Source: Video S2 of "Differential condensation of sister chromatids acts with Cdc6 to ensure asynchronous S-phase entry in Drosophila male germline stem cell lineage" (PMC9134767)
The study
The authors image histones in living and fixed adult fly testes to compare the two sets of sister chromatids as germline stem cells divide, and ask what this means for the daughter cells. Spermatogonial cells, the later transit-amplifying germ cells, are filmed for comparison.

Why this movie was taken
It belongs to the measurements of total histone amount. It should show one spermatogonial cell in a dissected, undrugged testis, with a fluorescently tagged H3 transgene driven by nanos-Gal4 (the text says eGFP, one methods passage mCherry). Grey signal is total H3, old and new together. Spinning disc confocal, 63× objective, 29°C. The printed clock runs from -30 to 05, probably minutes; zero is not defined. The orange dashed line probably outlines the cell; the yellow circles probably mark the two chromatid sets for measurement. The bar is probably 5 µm, as in the matching figure.

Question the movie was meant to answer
How is total H3 distributed between the two sets of sister chromatids when a spermatogonial cell divides?

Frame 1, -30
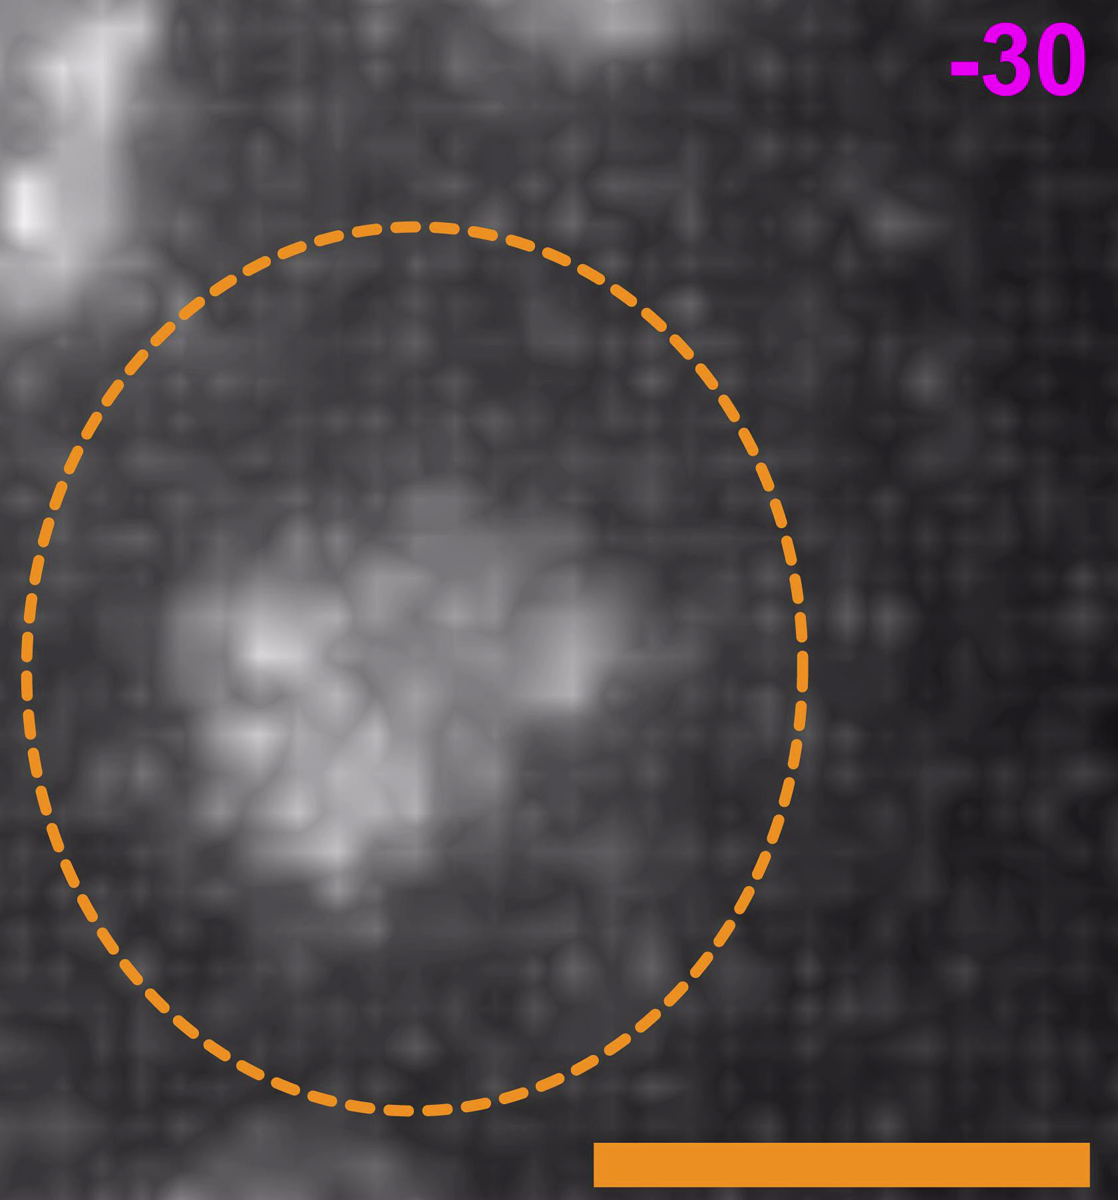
The outlined cell is a spermatogonium, a transit-amplifying descendant of a germline stem cell. Such cells divide in synchrony within a cyst of interconnected sisters, enclosed by somatic cells, before becoming spermatocytes [PMC6070716]. Nanos-Gal4 drives the tagged H3 in early germ cells, and H3 is built into nucleosomes, so its signal marks chromatin. During S phase, old H3 is recycled onto the two new DNA copies and newly made H3 fills the gaps; at anaphase, cohesin cleavage lets the spindle pull the sister chromatids apart. In related work from the same laboratory, stem cells segregated old H3 asymmetrically while spermatogonia divided old and new H3 almost equally, at mean ratios of 1.05 and 1.11 [PMC10174566]; the stem cell result has been disputed [PMC12993950]. This tag does not distinguish old from new, so the movie asks whether each chromatid set receives the same total H3.

At -30 the cell has not separated its chromatids. H3 occupies one irregular, ragged-edged territory about 5 by 4 µm, if the bar is 5 µm, with brighter clumps and fainter chromatin between them. It fills only about a fifth of the outlined cell. In a stem cell filmed in the same study, H3 filled about two fifths of the outline as a smooth round nucleus, then about a quarter once its chromatin had gathered into clumps. Condensing chromosomes in prophase or prometaphase are therefore likelier here than a G2 nucleus, though cell types differ and H3 alone cannot place the stage. The weak signal around the chromatin is probably unincorporated H3 plus background.

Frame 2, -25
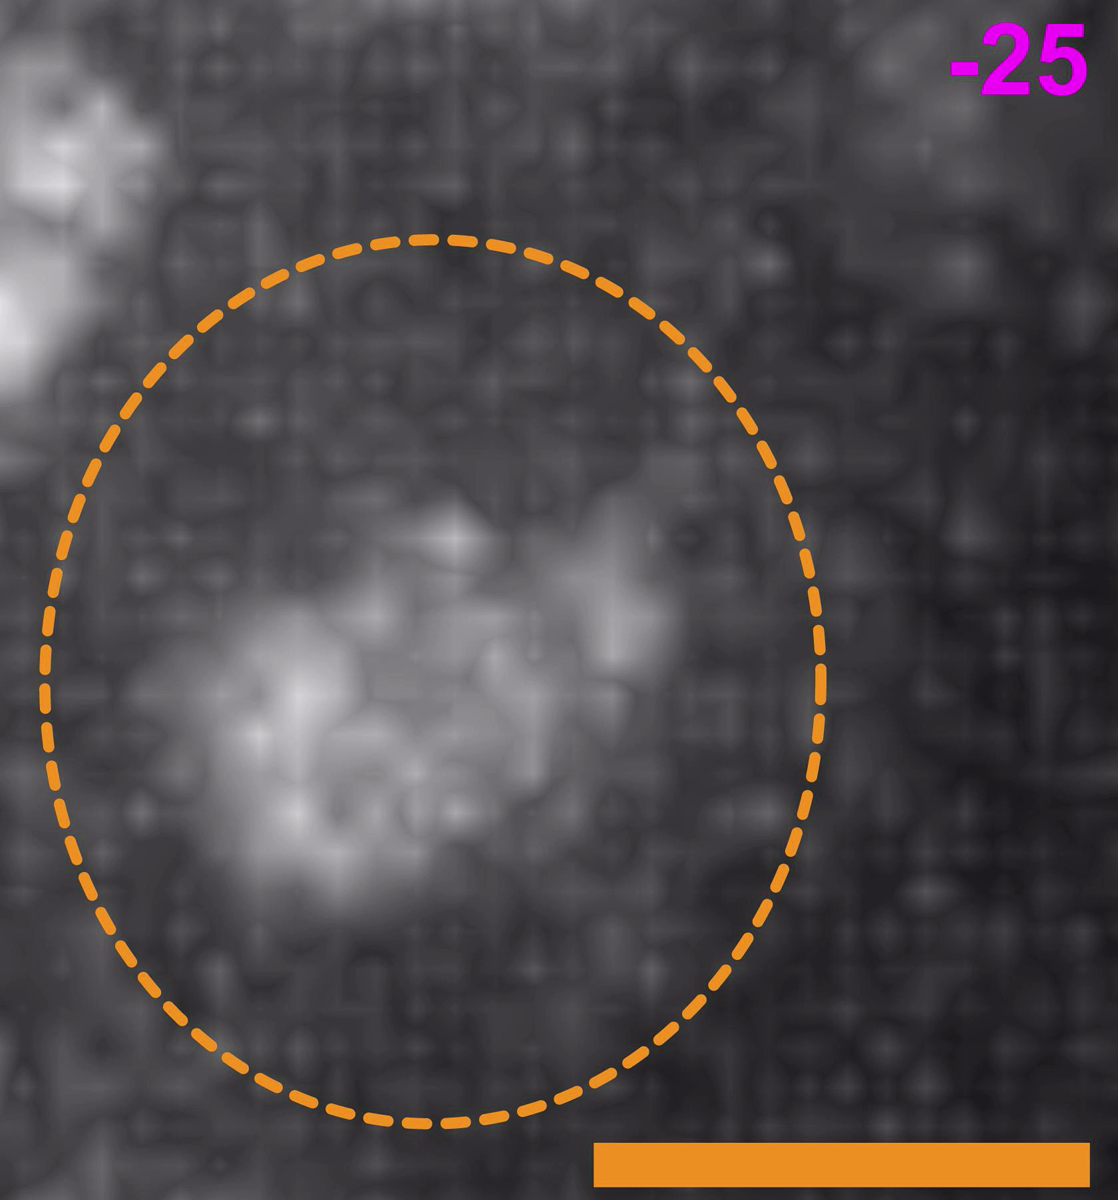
The spermatogonium still holds its replicated chromatin together: five clock units later it remains a single undivided territory of about the same size. The H3-rich clumps keep roughly the same arrangement, with the strongest mass on one side and a smaller lobe opposite, joined by fainter chromatin. Their outlines have shifted and a small spot now stands out at one edge, but chromatin turning or moving through the focal plane could explain both, so this is not clear evidence of further condensation.

The persistence of these domains fits prophase or prometaphase, when the replicated sisters are still held together by cohesin. If the clock is in minutes, five minutes have passed without the compaction into a plate expected once the spindle has aligned the chromosomes. The total H3 therefore cannot yet be assigned to two chromatid sets.

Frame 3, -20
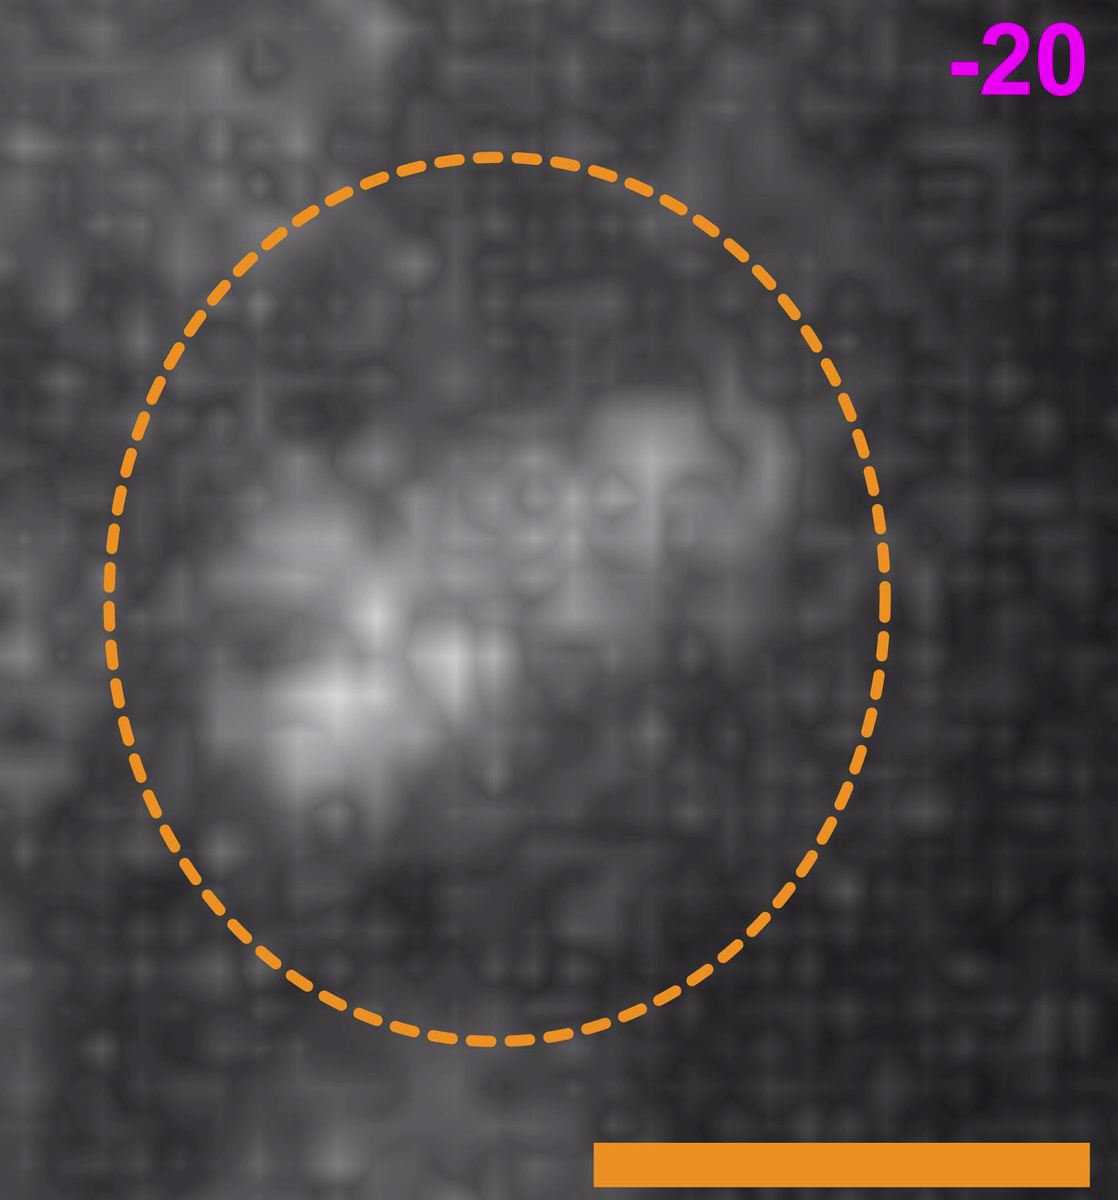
The spermatogonium's replicated chromatin is still one connected mass, now more drawn out, about 6.5 by 3.3 µm against 5.5 by 3.5 µm before if the bar is 5 µm. Several bright clumps crowd one end and a fainter lobe lies at the other, with dimmer chromatin between them. The area and summed H3 signal stay within about 5% of their earlier values, so the same chromatin has changed shape rather than compacted. Chromosomes spreading out in prophase or being pulled about by an early spindle could do this while cohesin still holds the sisters together, but so could a nucleus that has turned.

The two ends should not be read as separating sister chromatids: no plate has appeared first, and chromatin still bridges them. Nor does the brighter end show unequal H3 inheritance, because each lobe may contain different whole chromosomes. The bright neighbouring nucleus has also disappeared, although the cell shifted by only about 1.3 µm, in a direction that would have left much of the neighbour in view. The depth of the section relative to that neighbour has therefore probably changed, and some of the lengthening may come from seeing a different section of the same nucleus.

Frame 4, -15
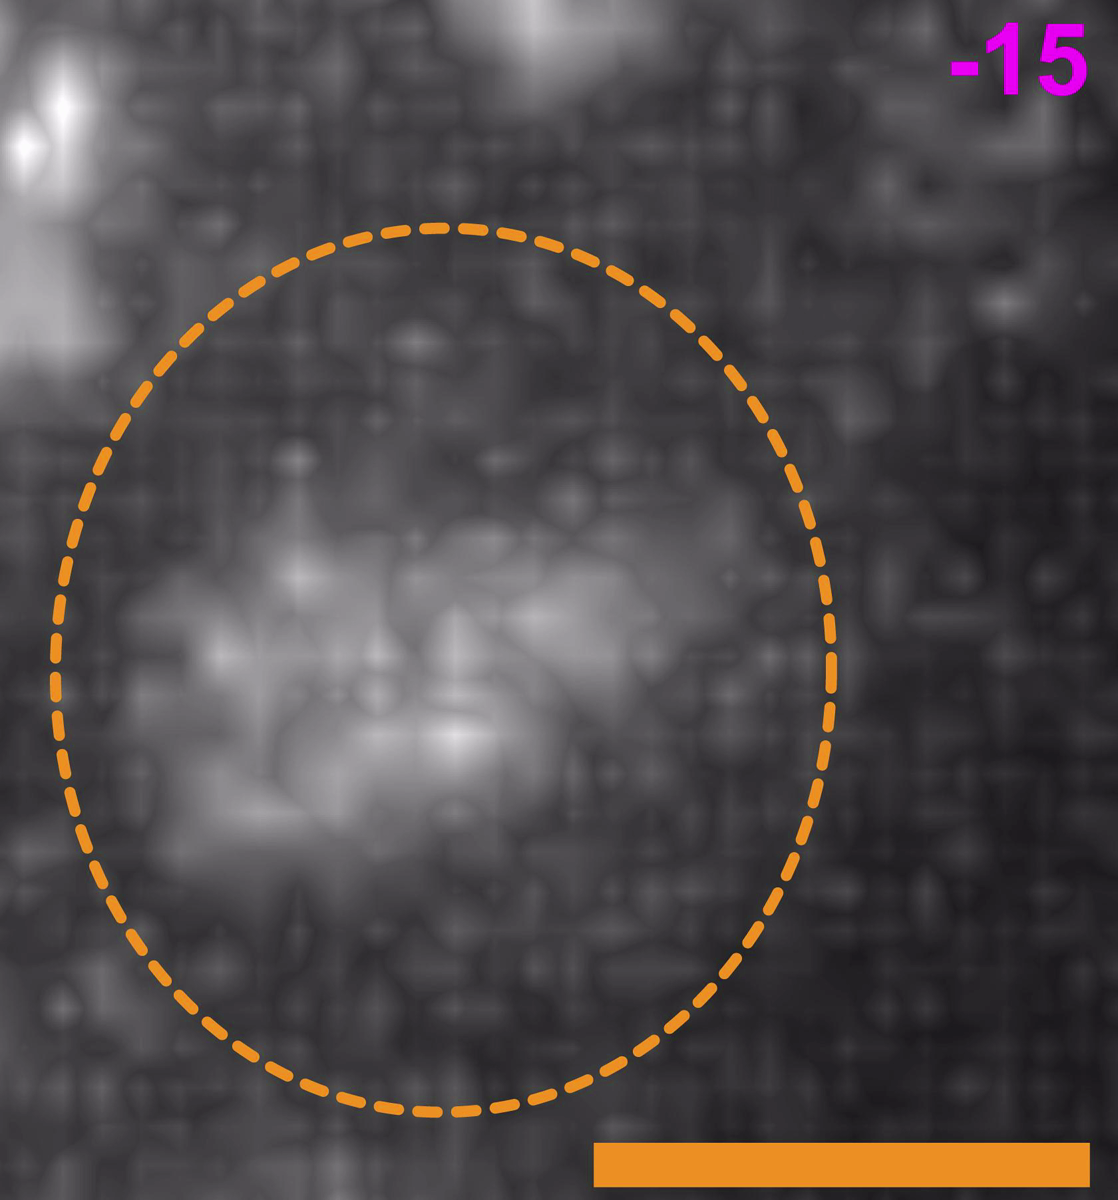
The spermatogonium still holds its replicated chromatin in one undivided mass, but the lopsided arrangement seen at -20 has gone. H3-rich clumps now spread across most of the territory, the strongest lies near its middle, and the two halves carry nearly equal signal, where one held about 1.5 times the other before. The long axis remains about 6 µm if the bar is 5 µm, and the area is no smaller, so the chromatin has not tightened into a plate. This supports reading the earlier lobes as regions of one nucleus, not separating sisters.

Prophase or prometaphase still fits. Drosophila males have only four chromosome pairs, so a few coarse clumps would be expected as chromosomes condense, though none can be identified here. The bright H3-positive neighbour missing at -20, probably a germ cell given the nanos driver, is back beside the cell, so the view has probably returned to nearly its earlier depth. A different section, or a turned nucleus, could therefore account for much of the change. Comparing H3 between sisters must still wait for anaphase.

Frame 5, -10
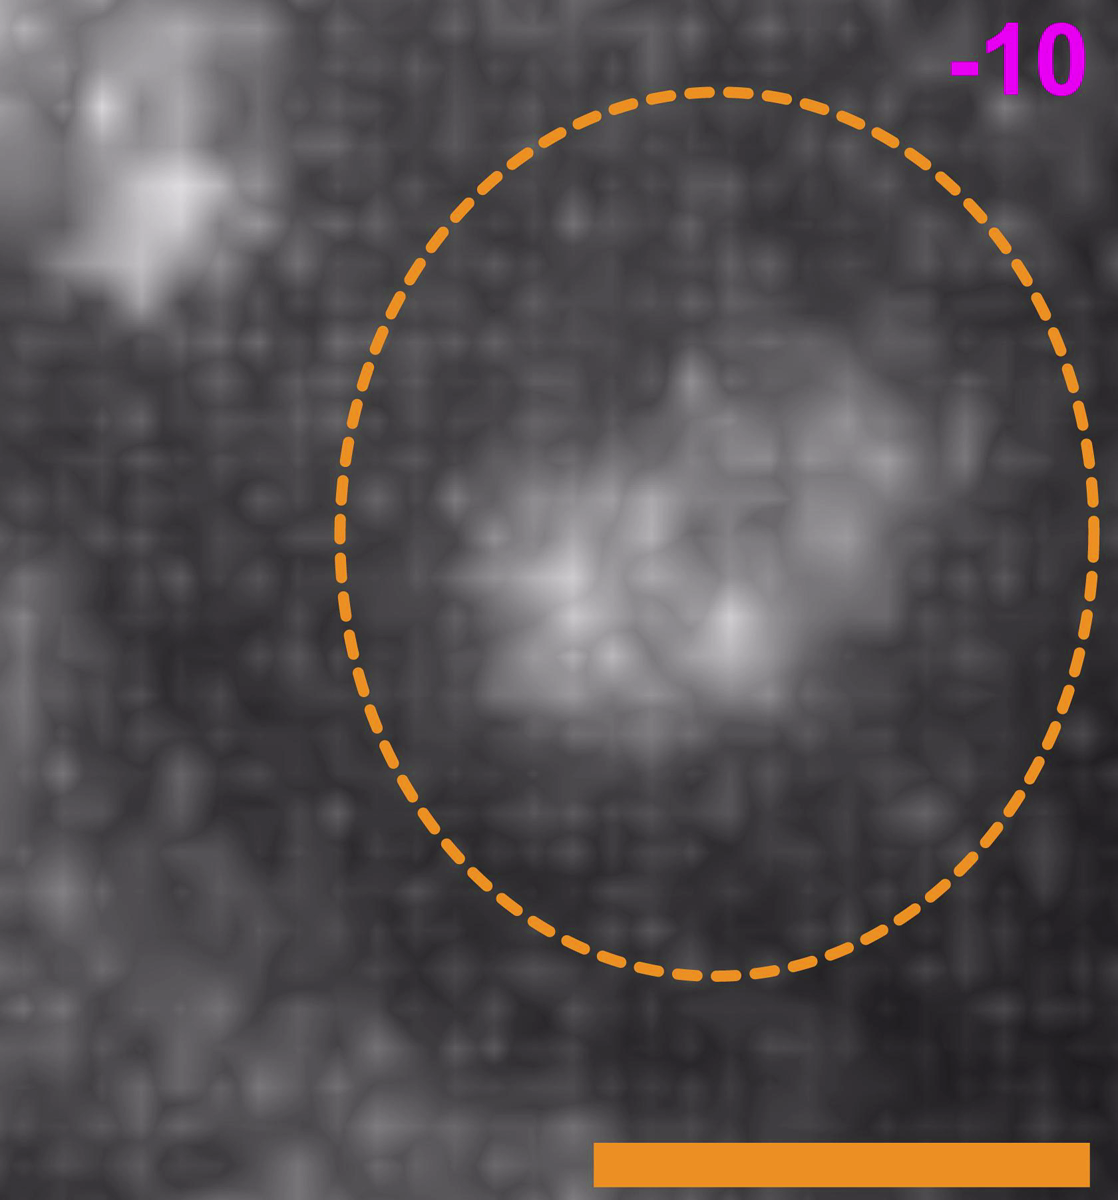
The spermatogonium still has one connected body of replicated chromatin, perhaps slightly more compact. The H3-rich territory is about 5.4 µm long against 5.8 µm at -15, if the bar is 5 µm, and its strongest clumps now crowd one side, with a broader, fainter lobe opposite. Condensin-driven folding could draw chromatin together like this, but the territory was just as small at -30, so the change is within the range already seen and may only reflect a different section or a turned nucleus.

The chromatin has shifted by a little over 3 µm and the outline follows it, while the bright neighbour moved only about half as far in the same direction. Tissue movement therefore explains part of the shift; the dissected testis keeps its contractile muscle sheath, a possible cause. The rest is movement of this cell or its chromatin relative to the neighbour, or an apparent shift from a change of section.

No metaphase plate is visible, so chromosomes show no sign of alignment on a spindle, and prophase or prometaphase remains likeliest. The brighter and fainter sides are still regions of one unseparated set, and say nothing about how H3 is shared between sisters.

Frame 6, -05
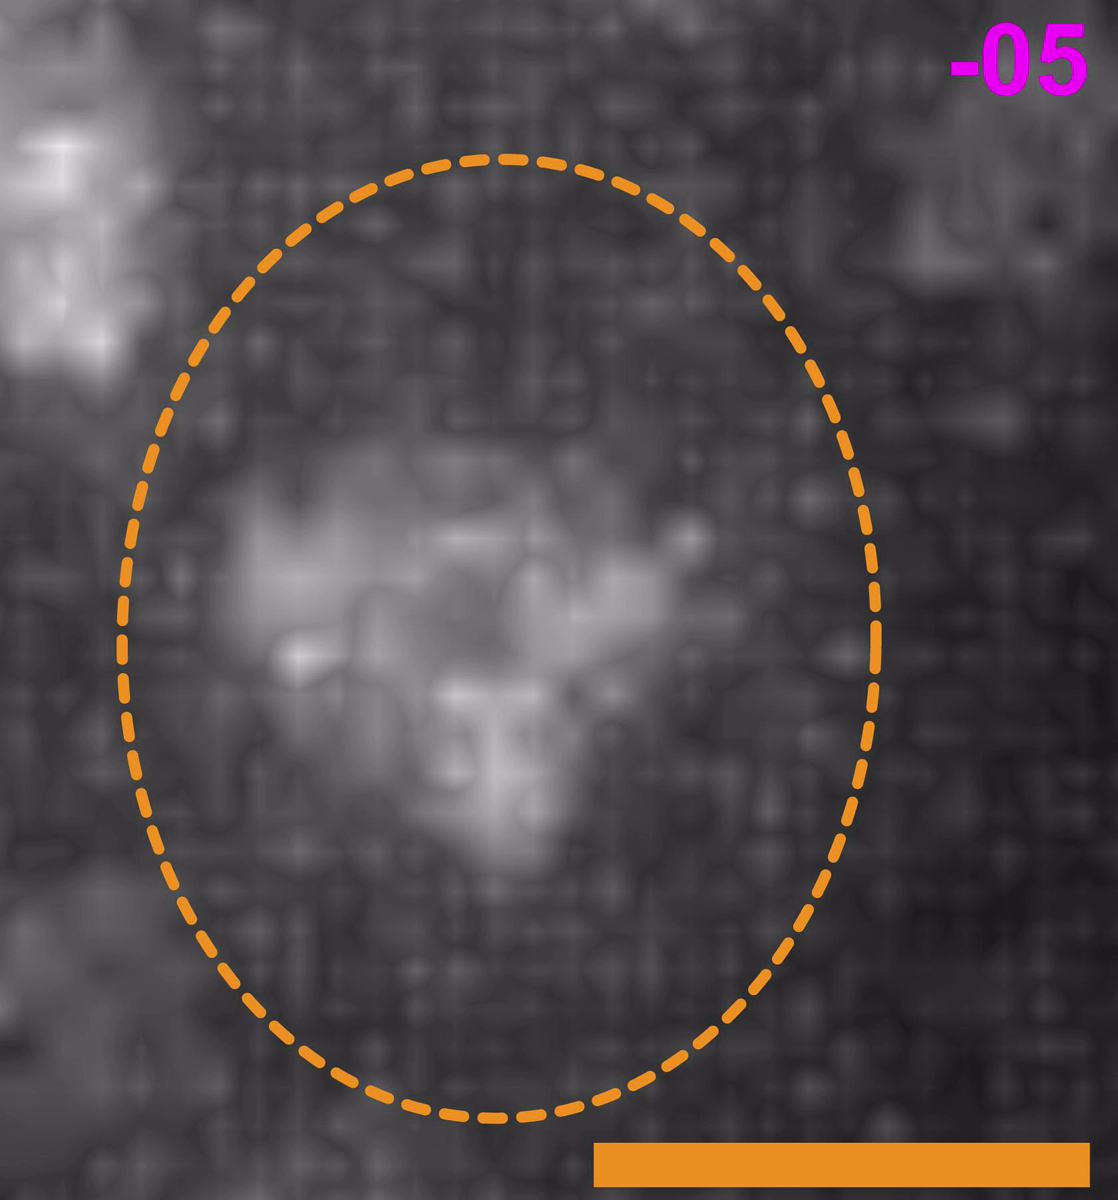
The spermatogonium's replicated chromatin now looks divided into a few thick domains, as expected if chromosomes are condensing in prophase or prometaphase. H3 marks three broad lobes, one on each side and a third below them, meeting around a dimmer centre with little more than half their signal, where at -10 the brightest clumps crowded one side. The territory has become rounder, about 4.8 by 4.1 µm against 5.4 by 3.5 µm if the bar is 5 µm, but its area and summed H3 are unchanged, so it has been rearranged rather than compacted.

The lobes could be large chromosomes or paired homologues. The dim centre could be the nucleolus, or the middle of a ring of chromosomes gathering around a spindle seen nearly end-on; H3 alone identifies none of these. A different section through a turned nucleus could also give this pattern, as the chromatin has shifted again, by about 2.5 µm.

The lobes are still joined, and three of them in a ring are not two sister sets. Their brightness therefore still cannot report how H3 is shared between sisters.

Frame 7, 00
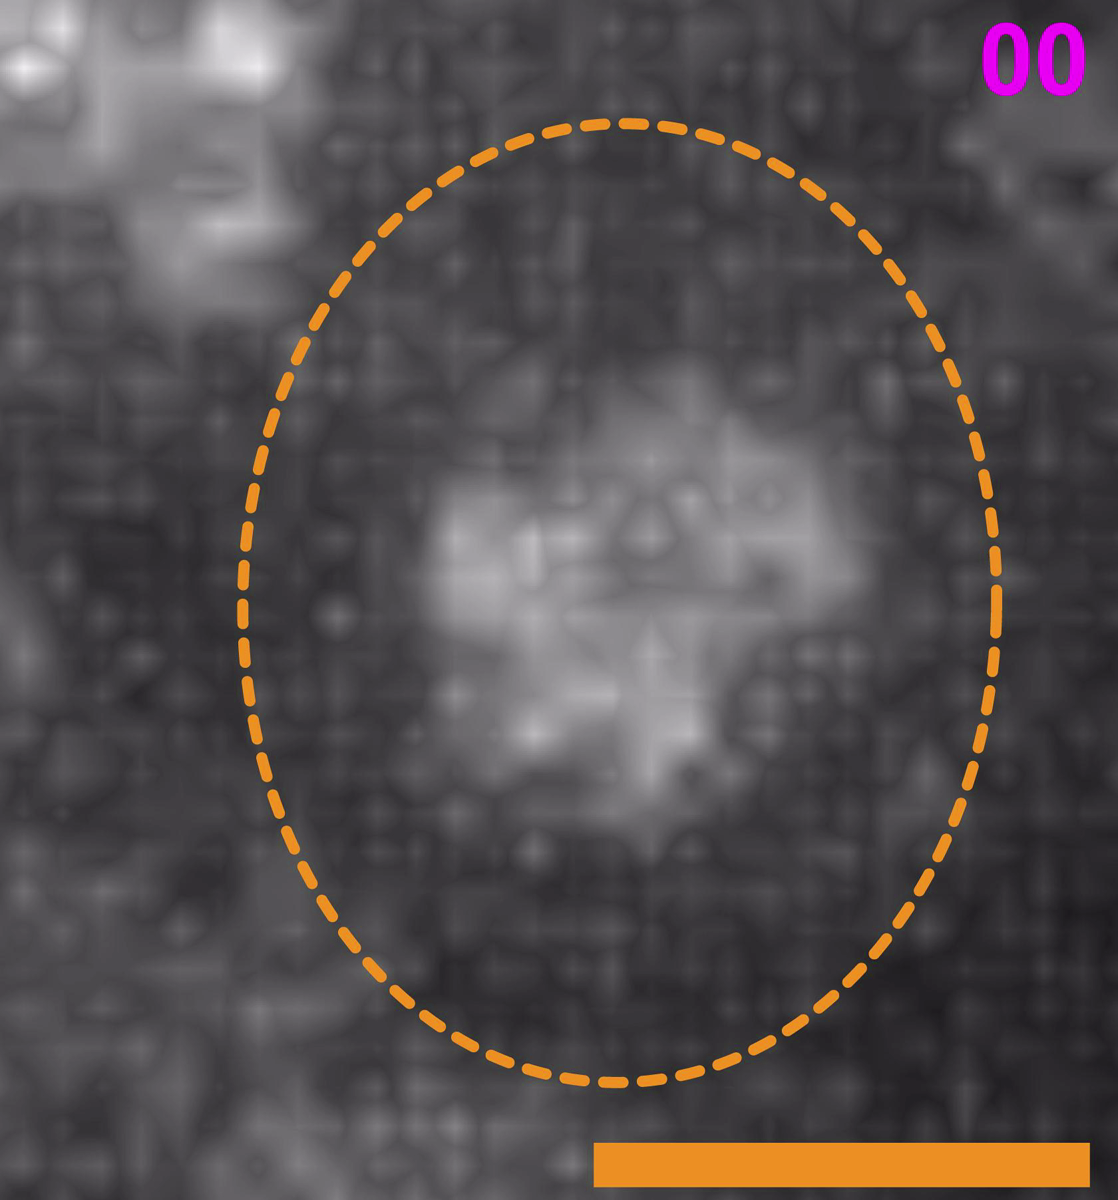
The spermatogonium still holds its replicated chromatin together, and the pattern of three broad domains seen at -05 is still recognisable: H3-rich lobes remain on both sides and below, although chromatin between the left and lower ones has filled in. The centre is only slightly brighter than before, at about two thirds of the lobes. The chromatin and its bright neighbour shifted together by nearly 2 µm, if the bar is 5 µm. The lobes may have kept their places through that movement, which would favour real chromosome domains, but a nucleus turned by about a third of a circle would match the earlier pattern at least as well, so individual lobes cannot be followed.

The territory is still about 4.8 by 4 µm with the same area, so further compaction is not evident. Prophase or prometaphase remains likeliest, and chromosomes ringed around a spindle seen nearly end-on cannot be excluded, with cohesin probably still holding sisters together. Clock zero therefore does not coincide with visible anaphase here. So far the H3 signal belongs to one undivided set.

